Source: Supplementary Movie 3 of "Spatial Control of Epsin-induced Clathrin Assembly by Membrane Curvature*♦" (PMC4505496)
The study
A cell-free reconstitution with purified proteins and artificial lipid membranes. The authors use real-time fluorescence microscopy to test how the endocytic adaptor epsin1 (rat, recombinant) recruits and assembles clathrin (purified from goat brain) on membranes of different shape.

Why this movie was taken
It is part of the kinetic analysis on SMrT templates, narrow lipid tubes lightly resting on a PEG-coated glass coverslip in a flow cell. The tubes contain PIP2, the lipid that epsin binds. They were incubated with 200 nM epsin for 10 min, excess epsin was rinsed away, and 40 nM Texas Red-labelled clathrin was then flowed in. Grey-scale brightness should be clathrin fluorescence (the channel is not labelled). Single panel; 100x objective, 25 °C. The paper gives 100 ms per frame; the printed clock runs from 0.1 to 199.7 s. Many file frames are repeats, so follow the clock. Scale bar 5 µm. Buffer flow can move objects.

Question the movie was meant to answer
After clathrin enters the chamber, how does its fluorescence on an epsin-coated tube change over time and in space?

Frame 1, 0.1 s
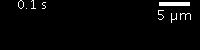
The system is a stripped-down piece of the endocytic machinery: a narrow lipid tube containing PIP2, a layer of epsin bound to it, and clathrin arriving from solution. In cells, epsin's ENTH domain grips PIP2 and folds a helix into the membrane, while its long disordered tail carries clathrin-binding motifs that catch the terminal domains at the ends of triskelion legs. Clathrin cannot bind lipid itself, so an adaptor must hold it there. Once triskelia are concentrated, their legs can interlock into a polygonal lattice, which strengthens each one's hold on the membrane.

Here unbound epsin has been rinsed away, so any clathrin captured should reflect adaptor already on the tube. The experiment asks whether triskelia simply coat the tube evenly as they bind epsin, or whether they nucleate at separate sites that grow, and how quickly either process saturates.

At 0.1 s the epsin-coated tube holds no detectable clathrin: neither a line nor spots rise above the dark background. The tube and its epsin are presumably present but are not visible in what should be the clathrin channel. Clathrin has probably not reached this region yet, although a few bound triskelia could lie below the detection or display threshold.

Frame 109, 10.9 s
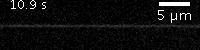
Clathrin has reached the tube, and the pre-bound epsin is capturing it along the whole visible length. The first traces appear at about 3.7 s as faint, broken patches. They join into a nearly continuous line by 5.7–7.3 s, which keeps brightening to 10.9 s. Surrounding fluorescence also rises from about 8.9 s, probably as labelled triskelia in solution build up. The tube stands out above that haze, so clathrin is concentrated on the membrane.

With unbound epsin rinsed away, the simplest reading is that triskelia dock on epsin tails already spread along the tube. Capture starts almost everywhere at once, with no front travelling from one end. The slight beading shifts between moments and is close to the noise, so no lasting nucleation site can be identified yet. This dim, fairly even signal probably reflects early recruitment; it cannot show whether the legs have begun to interlock into a lattice.

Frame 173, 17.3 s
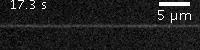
Clathrin is still arriving faster than the tube concentrates it. Fluorescence around the tube roughly triples from 10.9 to 17.3 s, which fits labelled triskelia still building up in the surrounding solution. Once that haze is subtracted, the tube's own signal rises only by about 15%, so little further clathrin is being held by epsin over these seconds.

If binding simply followed supply, the tube should have brightened much more. The diffuse pool is therefore probably close to a limit set by the free epsin tails or by how weakly a lone triskelion holds on, not by delivery alone; an unknown display contrast keeps this tentative. Clathrin remains spread along the whole visible tube. Slightly brighter beads change place from moment to moment, so none yet qualifies as a growing assembly site. Triskelia are probably binding and leaving epsin tails individually or in small groups, still too sparse for a stable lattice nucleus, although nuclei below the detection limit could already exist.

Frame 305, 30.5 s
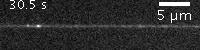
The system has moved from diffuse capture to local assembly: clathrin now concentrates at discrete foci on the epsin-coated tube, the clearest two about 1.6 µm apart. One is a weak bead that holds its position from about 21.7 s; its site has carried slightly more clathrin than average since about 6 s, so it may be an early nucleus or a spot where the tube touches the coverslip. Its neighbour can be traced to a faint bead almost 3 µm away at 24 s. That bead moves to about 1.4 µm away by 26.1 s, then roughly doubles its peak brightness by 30 s. Fainter foci farther along drift the same way, at about 1 µm/s by 29 s, so the membrane or the whole tube is already moving toward the weak bead.

This uneven growth fits cooperative assembly. Once enough triskelia meet, leg-to-leg contacts probably slow their escape, so the cluster gains more while sparse neighbours keep exchanging. Triskelia could come from solution, but the drift could also carry small clusters in from upstream. A ready-made clathrin aggregate landing there is less likely, since the cluster approaches and brightens in steps, but lattice structure cannot be resolved here.

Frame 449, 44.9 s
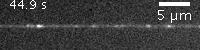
Clathrin is concentrating into more clusters on the epsin-coated tube, and nearly all of them move along it together. The bright cluster runs almost 4 µm away from its weaker neighbour between 31.3 and 33.7 s, then returns by 36.5 s, and it can be followed throughout. Other foci turn back at the same moments. From about 38 to 44 s at least three slide toward the weak cluster at about 0.8 µm/s in unchanged order, and distinct foci in view rise from about four to six.

Epsin is held by PIP2 in a fluid bilayer, so single clusters could diffuse, but motion this coordinated means that the tube or its membrane is being carried, probably by buffer flow. Only the weak cluster stays put, which suggests it is pinned, perhaps to the coverslip. The tube blurs at 32–34 s and again at 36.9 s, close to these fast movements, so the dimming is defocus and the chamber was probably disturbed.

After each return the bright cluster halts a little over 1 µm from the pinned one while foci behind it keep coming. There it enlarges and is elongated by 44.9 s, through added triskelia or cluster crowding.

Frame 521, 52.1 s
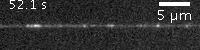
The clathrin clusters make another shared excursion, so tube or membrane movement still dominates over independent diffusion. Between 44.9 and 46.5 s the bright cluster and the main foci beyond it run about 2.3–3 µm away from the pinned cluster, nearly as one body. They then drift back more slowly and keep their order. Because they can be followed as an ordered set, several are lasting assemblies that outlive single-triskelion exchange, probably held by multiple epsin contacts and leg-to-leg bonds.

The way back differs from the way out. The bright cluster stops again a little over 1 µm from the pinned cluster, which stays put, while the foci farther away overshoot their starting points by about 1.5–1.8 µm. Spacings therefore shrink on the return. Membrane probably compresses, or clusters jam, against the pinned site; the faint companion beside it moves only about 1.3 µm.

Growth is harder to judge. The bright cluster is compact at 47.3–48.5 s and elongates on its return but shows no clear gain, so the elongation may reflect crowding near the pinned site or motion blur.

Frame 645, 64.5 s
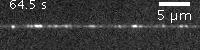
The clathrin clusters are now sturdier, but they are also being carried together toward the pinned site, so crowding and true growth overlap. From 52.1 to 64.5 s the foci beyond the bright cluster shift about 3–4 µm inward in the same order, those farthest away most, while the bright cluster itself makes no net advance. A fast outward run interrupts this between 57.3 and 59.7 s and moves all of them nearly equally, by about 2.4–3 µm. So outward runs mostly translate the set, while the slower inward drift crowds it against an anchored site, probably with flow driving both.

Several foci are brighter and more distinct by 62.5–64.5 s, even well away from the anchor: the major one farthest along gains roughly 40% in peak brightness. That suggests further triskelion addition. The bright cluster beside the anchor stays elongated, so accumulation or merger are both possible. The brief fading at 60.5 s is whole-tube defocus, not disassembly.

A bright focus appears beyond the anchor at 64.5 s, fully formed and absent only 0.4 s earlier. That is too abrupt for local growth, and no cluster is seen sliding in. A preformed aggregate touching or crossing the tube is the best explanation; a blurred particle off the tube at 58.5 s shows that such particles are about.

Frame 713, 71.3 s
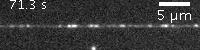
The clathrin clusters now behave as lasting assemblies carried on moving membrane. From 65.7 to 71.3 s the major ones travel about 5–5.5 µm away from the pinned cluster at roughly 1 µm/s, keeping their order and most of their spacing. As in the earlier outward runs, the shift is nearly uniform, so between the foci there is mostly translation; this time it is larger and has not turned back. Faint foci beyond the anchor move toward it, at about 0.4 µm/s, so the tube or its lipid probably slides past a cluster stuck to the coverslip.

The bright assembly stays bright after leaving the anchor, so overlap there did not create its signal; it now resolves into two neighbouring foci. The next pair closes from about 1.6 to 0.8 µm and brightens, suggesting some independent movement, perhaps with triskelion addition. The membrane opening behind them carries only dim clathrin, with no new nucleus yet.

The abrupt focus beyond the anchor is gone by 64.9 s, so it lasted well under a second: a particle touched or crossed the tube without staying. A bright particle off the tube at 71.3 s, possibly a clathrin aggregate, fits that reading.

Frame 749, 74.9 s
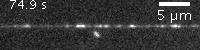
The clathrin assemblies are still being carried away from the pinned cluster, but more slowly. Those beyond the widening gap advance about 1.2–1.8 µm in 3.6 s, or 0.3–0.5 µm/s, in unchanged order, while the pinned cluster stays put. Shifts rise slightly with distance, so modest tube stretching probably accompanies the sliding. Most foci show no clear gain. The gap carries only dim clathrin and no nucleus, so exposing epsin-coated membrane for a few seconds does not by itself start visible assembly.

The pair I suggested was converging blurs together at 72.1 s, then separates to about 1.0 µm, so that approach was not a merger and its brightening is unsafe evidence of growth. A weak focus ahead of it travels with the membrane and is a candidate assembly, though its brightness still flickers.

An untethered particle, possibly aggregated clathrin, wanders in and out of focus to about 1 µm from the tube without binding. If it is the same particle throughout, it reverses direction while the clusters keep advancing, which suggests diffusion rather than steady flow alone.

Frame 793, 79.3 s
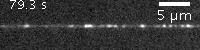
The clathrin assemblies are still drifting away from the pinned cluster, and the spread in their motion now points to a tube being stretched as well as carried along. In 4.4 s the weak focus nearest the anchor moves about 0.6 µm, the bright double assembly 1.2 µm and the farthest major one about 1.8 µm, all in the same order. Tightly paired foci keep their spacing of about 1.0 µm, so these assemblies ride the membrane rather than diffusing separately.

The free particle overlaps the tube at 75.3 s and lies across it again at 76.1 s, bright each time, then leaves only a faint haze at 76.5 s and disappears. It stays less than a second at each contact and leaves no new focus and no lasting gain in the pair it passed, so this encounter gives no support for aggregate capture as a source of clusters.

Toward the far end, foci become more distinct by 78.5–79.3 s and one elongated cluster resolves into two. This could be triskelion addition, but stretching or sharper focus could look the same.

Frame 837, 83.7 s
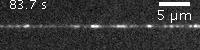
The clathrin assemblies are still being carried away from the pinned cluster, now at only about 0.25 µm/s and almost as one body. The weak focus nearest the anchor moves about 0.9 µm, the bright double assembly 1.1 µm and those far beyond it 1.1–1.3 µm. So the tube or its membrane is now mainly sliding, and the stretching seen over the previous few seconds has largely stopped.

The double assembly keeps its length of about 1.1 µm and, apart from a brief defocus near 80.9 s, its brightness. With no visible gain or loss over four seconds, its clathrin is probably held by many contacts, with any triskelion exchange roughly balanced. The next pair blurs into one patch by 83.7 s, but it has done this before and separated, so fusion is not established.

Faint clathrin beads lie beside the anchor on its far side, perhaps on incoming membrane, though they flicker. The gap still has no lasting nucleus.

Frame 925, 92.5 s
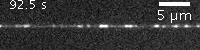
The clathrin assemblies are still riding the membrane away from the pinned cluster, but the slide is running down. The bright double assembly advances about 1.4 µm in 8.8 s, or 0.16 µm/s, and the next major foci about 1.2 µm, with unchanged order. Its length and brightness barely change, which fits a stable cluster, although near-white display could hide slow triskelion addition.

The first clear independent movement now appears among the small assemblies. The weak patch behind the double assembly resolves into two foci about 0.9 µm apart by 88.1 s. The leading one keeps sliding forward, while the trailing one runs about 0.8 µm backward by 90.3 s, opening the pair to about 2 µm, and then comes forward again to about 1.4 µm away. Flow carrying both cannot do that, so small clathrin–epsin clusters probably diffuse on the fluid membrane. A single focus farther along elongates at 89.7 s and shows a companion about 1.1 µm ahead by 92.5 s, without abrupt arrival, so crowded clusters separating is likelier than aggregates landing.

A faint bead in the gap has persisted since about 89 s, twice as bright as its surroundings: a candidate nucleus. A focus appearing at the visible end beyond the anchor at 92.5 s may be arriving on incoming membrane.

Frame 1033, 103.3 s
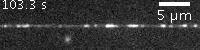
The slide is still running down, and what stands out now is how the largest clathrin assemblies keep their identity while lengthening. Most foci beyond the gap move about 1.0–1.4 µm in 10.8 s, or roughly 0.1 µm/s, in unchanged order. The bright double assembly lengthens from about 1.5 to 2 µm through a dim extension on its leading side. A faint bead just ahead of it at 97.7–99.7 s is no longer separate by 101.7 s, so a small cluster may have joined it. Triskelion addition at its edge or brief overlap is also possible, since a similar extension came and went near 96 s. The next assembly also lengthens.

The focus beyond the anchor moves about 0.8 µm toward it, supporting delivery on incoming membrane. The pinned cluster's companion brightens, making a patch about 2 µm long, probably through local addition or crowding. The gap bead flickers and does not move steadily, so nucleation there remains unproven. Untethered particles pass without binding visibly.

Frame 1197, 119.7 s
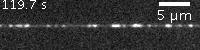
Small clathrin beads now populate the gap, the stretch of epsin-coated membrane that had stayed almost bare. The candidate bead there can be followed, with flicker, through about 0.6 µm of forward movement, and by 119.7 s two more beads sit closer to the anchor, about 1.25 µm apart. The nearer one can be traced back: it wanders, coming within about 1.2 µm of the anchor near 112 s, then moves about 2 µm outward in 7 s, much faster than the slide. So it is a lasting, diffusing cluster that began near the anchor, by nucleation or shedding there. Clathrin summed over the gap rises less than 10%, so this is mostly gathering into beads.

The slide has almost stopped, with most major assemblies advancing only 0.5–1 µm in 16 s. The bright double assembly stops lengthening: between about 110 and 113 s its dim leading extension moves off as a separate bead, to more than 1 µm ahead, and the assembly is dimmer and shorter by about that amount. The small cluster had therefore been resting against the edge, not built into it. The next assembly looks fuller, probably from triskelion addition.

The pinned cluster stays put. The focus beyond it waits until about 111 s, then approaches by nearly 1 µm, again fitting membrane delivery.

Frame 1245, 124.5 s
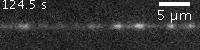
With the membrane slide nearly stopped, the large clathrin assemblies sit almost still while smaller clusters shuffle between them. From 119.7 to 123.7 s the bright double assembly and the next one move only about 0.1–0.3 µm and stay bright. The pair trailing them opens from about 0.8 to 1.3 µm, passing through three foci at 120.5 s. Bulk sliding cannot explain that, so small clathrin–epsin clusters probably diffuse on the fluid bilayer while large ones, held by many contacts, move little.

The pinned cluster stays put as its companion creeps about 0.4 µm closer, until they form one patch by 123.7 s. Crowding or early merger would fit, but neither is proven. A major assembly near the far end dims as fainter beads appear ahead of it, possibly by splitting. The gap beads persist with flicker and little net movement, favouring lasting assemblies there.

The dimming at 124.5 s is whole-tube defocus, not clathrin loss.

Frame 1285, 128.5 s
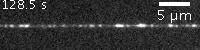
The large clathrin assemblies hold their places while small clusters shift between them, so epsin-bound clathrin has settled into separate sites instead of a continuous coat. The two brightest assemblies advance only about 0.2 µm, and the pinned patch stays put. Their signal is back by 125.3 s, confirming that the dimming was defocus; near-white display hides any slow triskelion gain.

A small bead between the two brightest assemblies wanders about 0.3 µm and back without joining either. It dims somewhat by 128.5 s, perhaps through triskelion loss, but flicker is comparable. Fluid membrane could let it diffuse, yet nearness alone does not make it fuse within seconds. Near the far end, a major assembly elongates, then shows a companion from 126.5 s that moves from about 0.6 to 1 µm ahead while the main focus stays bright. This suggests a small cluster separating, though two clusters that had overlapped would look the same.

One gap bead keeps its position, strengthening the case for a lasting assembly there; its neighbours shift and flicker.

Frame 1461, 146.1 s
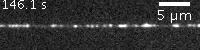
Small clathrin clusters are gathering at large assemblies, while the slow slide continues. Beside the pinned cluster, which stays put, dim foci on its far side become a bright beaded row about 3 µm long. The membrane immediately ahead remains nearly bare. The pinned site probably obstructs clusters arriving on incoming membrane; triskelion addition could also contribute.

The brightest assemblies advance only about 0.5–0.9 µm in 17.6 s, with little change in length. A bead ahead of the fuller one reverses after 137.3 s, closing from about 2 to 1.2 µm and ending against its edge. Since it moves against the slide, diffusion of a clathrin–epsin cluster is a good explanation. Farther along, the companion I suggested had split off is no longer distinct from 137.3 s, so capture or renewed overlap is possible.

Between these large assemblies and the gap, small foci brighten and regroup; one compact focus at 140.1 s gives way to several by 143.3 s, so contact does not ensure fusion.

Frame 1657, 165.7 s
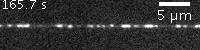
Clathrin on the tube is condensing into fewer, denser assemblies separated by nearly bare membrane. The 3 µm row of beads behind the pinned end packs into a brighter patch about 1.9 µm long, while its front edge stays put. Clusters probably pile up there, with some lattice joining or triskelion addition. At the gap's leading edge, a bright focus jumps back about 1 µm by 149.3 s, against the slide, then stays within about 0.5 µm. Dim foci behind it brighten from 156.1 s. A bead between them is distinct at 162.5 s, but by 165.7 s only one elongated focus remains, so joining is possible but recent.

Contact often fails to fuse clusters. A bead trailing the fuller large assembly touches it around 156–159 s and then separates, and the one I described ending against its leading edge remains distinct. Probably small clusters diffuse, while finished lattice edges join slowly.

The largest assemblies advance only about 0.4–0.5 µm in 19.6 s without clear growth, though near-white display could hide slow gain.

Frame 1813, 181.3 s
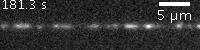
Clathrin has largely settled into separate assemblies, while small clusters keep shuttling between them and touching without lasting fusion. The fuller large assembly and the pinned patch stay put, and the double assembly creeps forward about 0.3–0.5 µm by 178.5 s. The small bead between the two large ones reaches the trailing edge of one at about 171 s, then moves back against the slide and sits at the leading edge of the other from 176.1 s. Diffusion on the fluid membrane explains this reversal, and brief contact apparently does not let triskelion legs interlock.

The elongated focus at the gap's leading edge again resolves into two by 178.5 s, so the joining I suggested there was not lasting.

A bead appears at 172.9 s on the bare membrane, a little over 1 µm ahead of the pinned patch, and then persists while it wanders. It is absent 0.4 s earlier, is near full brightness almost at once, lies slightly to one side of the tube axis at first, and has no trail leading from the patch. A preformed cluster landing from solution is therefore the best explanation, and unlike earlier particles it stays. The overall dimming at 181.3 s is defocus, not clathrin loss.

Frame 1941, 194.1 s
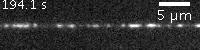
Small clusters are still moving along the tube, but one may now be joining a large clathrin assembly. The bead at the double assembly's leading edge is separate until about 189 s, roughly 0.6–0.9 µm ahead of it. It becomes a tapering extension by 189.7 s, and from then on no dip divides the two: a single bright body remains, grown from about 1.3 to 1.7 µm. Such even brightness fits triskelion legs interlocking, but it has lasted only seconds, near-white display could hide a seam, and earlier contacts came apart.

At the gap's leading edge, two beads give way to one between them by 187.7 s, again a possible merger; a companion stays about 1.9 µm behind.

The bead ahead of the pinned patch wanders out about 0.9 µm and returns to within 1 µm, while the patch stays put and both large assemblies creep forward about 0.3 µm. Diffusion of a lasting clathrin–epsin cluster explains this best. Most of the signal returns by 183.3 s, so the dimming was defocus, but the tube stays slightly blurred. That alone does not explain the joining, because the bead was resolved in the same soft focus up to about 189 s.

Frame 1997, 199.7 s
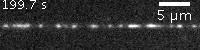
At the end of the movie, clathrin is held in separate assemblies that barely move, while small clusters still shuttle, touch and part. The pinned patch and both large assemblies shift no more than about 0.3 µm, so the slide has essentially stopped. Yet the bead ahead of the patch moves about 0.9 µm outward, and two foci behind the double assembly close from about 2.3 to 0.7 µm by 196.9 s, then reopen to 1.7 µm. Diffusion of clathrin–epsin clusters on fluid membrane fits both.

The double assembly remains one bright body, making the recent joining more credible, though still only seconds old and seen in slightly soft focus. At the far end, a bright cluster separates from a weaker one by 196.1 s and leaves view, so that loss is not disassembly.

Overall, clathrin first docked diffusely along the tube, then concentrated into lasting assemblies, probably through leg-to-leg contacts and cluster crowding. The number of distinct foci has held at about 12–14 since about 100–120 s and tube-wide clathrin has changed little since about 170 s, so assembly has slowed; but the brightest assemblies are near white, so a slow continuing gain inside them could be hidden.

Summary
Epsin, held by PIP2 on a fluid lipid tube, supplies the docking sites that clathrin cannot make for itself. No clathrin is detectable at 0.1 s. From about 3.7 s clathrin docks as faint patches, which form a nearly continuous line by 5.7–7.3 s. That dim line nears its final level by about 14 s, although clathrin in solution keeps rising until about 40 s. From about 20 to 30 s discrete foci appear, probably because leg-to-leg contacts slow triskelion escape. From the late 20s to 66 s the foci move as an ordered set: fast outward runs near 31, 45 and 58 s alternate with slower drift toward one pinned cluster. From 65.7 s they slide away from it, at first at about 1 µm/s, then slow almost to a stop by about 120 s. From about 88 s small clusters also move on their own, touching and often separating, while large assemblies barely diffuse. By 199.7 s bright assemblies are separated by dim membrane. Triskelion addition, cluster crowding, at least one probable landing (172.9 s) and possible merger contributed, but lattice structure was not resolved.

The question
The movie answers most of this. In space, clathrin starts as a dim, nearly even line (5.7–17 s) and then gathers into separate foci, never forming a uniform bright coat. Distinct foci in the 32 µm view rise from none at 16 s to about 4 at 30 s, 8 at 60 s and 12 at 100 s, then hold at 12–14. The dimmest membrane between them stays close to its 14 s level to the end. In time, capture has two phases: a fast diffuse one, largely over by about 14 s, and a slow one carried by foci. Above background, the whole tube's signal roughly doubles from 14 s to about 80 s, reaches almost three times by 170 s, and then changes little. These late values are lower limits, because the brightest assemblies are clipped, and focus softens after 181 s. In the paper's movie of epsin alone, epsin coats a tube almost evenly, so the clathrin foci are unlikely to copy a pre-existing epsin pattern, though labelled epsin was not imaged here. In the L6W epsin movie most foci grow and stay in place, so sliding is not needed to make foci. This movie does not fully separate nucleation in place from gathering of mobile clusters, and it has no epsin-free control.

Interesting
First, small clusters diffuse but rarely fuse on contact. Over about 3 s, three followed beads spread several times farther than two large assemblies did. One cluster that rested against the double assembly left again at 110–113 s, and others touched and parted at 156–181 s; one apparent joining lasts from about 190 s to the end. Finished lattice edges may interlock slowly. I am confident that contacts fail, but not that the joining is fusion. Two-colour clathrin batches and super-resolution imaging could test this.

Second, one cluster stays put while the others slide. During the inward drifts the bright cluster stopped a little over 1 µm short of it each time (36–44, 49–57 and 62–66 s) while more distant foci kept coming, and beads later piled up behind it from the other side (128.5–165.7 s). An assembly stuck to the coverslip may act as a barrier on moving membrane; in other work, endophilin scaffolds on membrane tubes block lipid diffusion (PMC5576516). I am confident of the pinning, less so of the barrier. A lipid dye with photobleached marks, with flow stopped and restarted, would separate lipid flow from tube movement.

Third, membrane between assemblies stays dim, yet its clathrin does not visibly fall as the foci grow. That argues against strong draining of epsin into the clusters, and suggests a weakly held pool in balance with solution that seldom nucleates. In simulations, clathrin needs a minimum adaptor density to nucleate even when clathrin is abundant (PMC8979592), so local epsin density may decide where foci form. This is a guess; labelled epsin imaged alongside clathrin would test it.

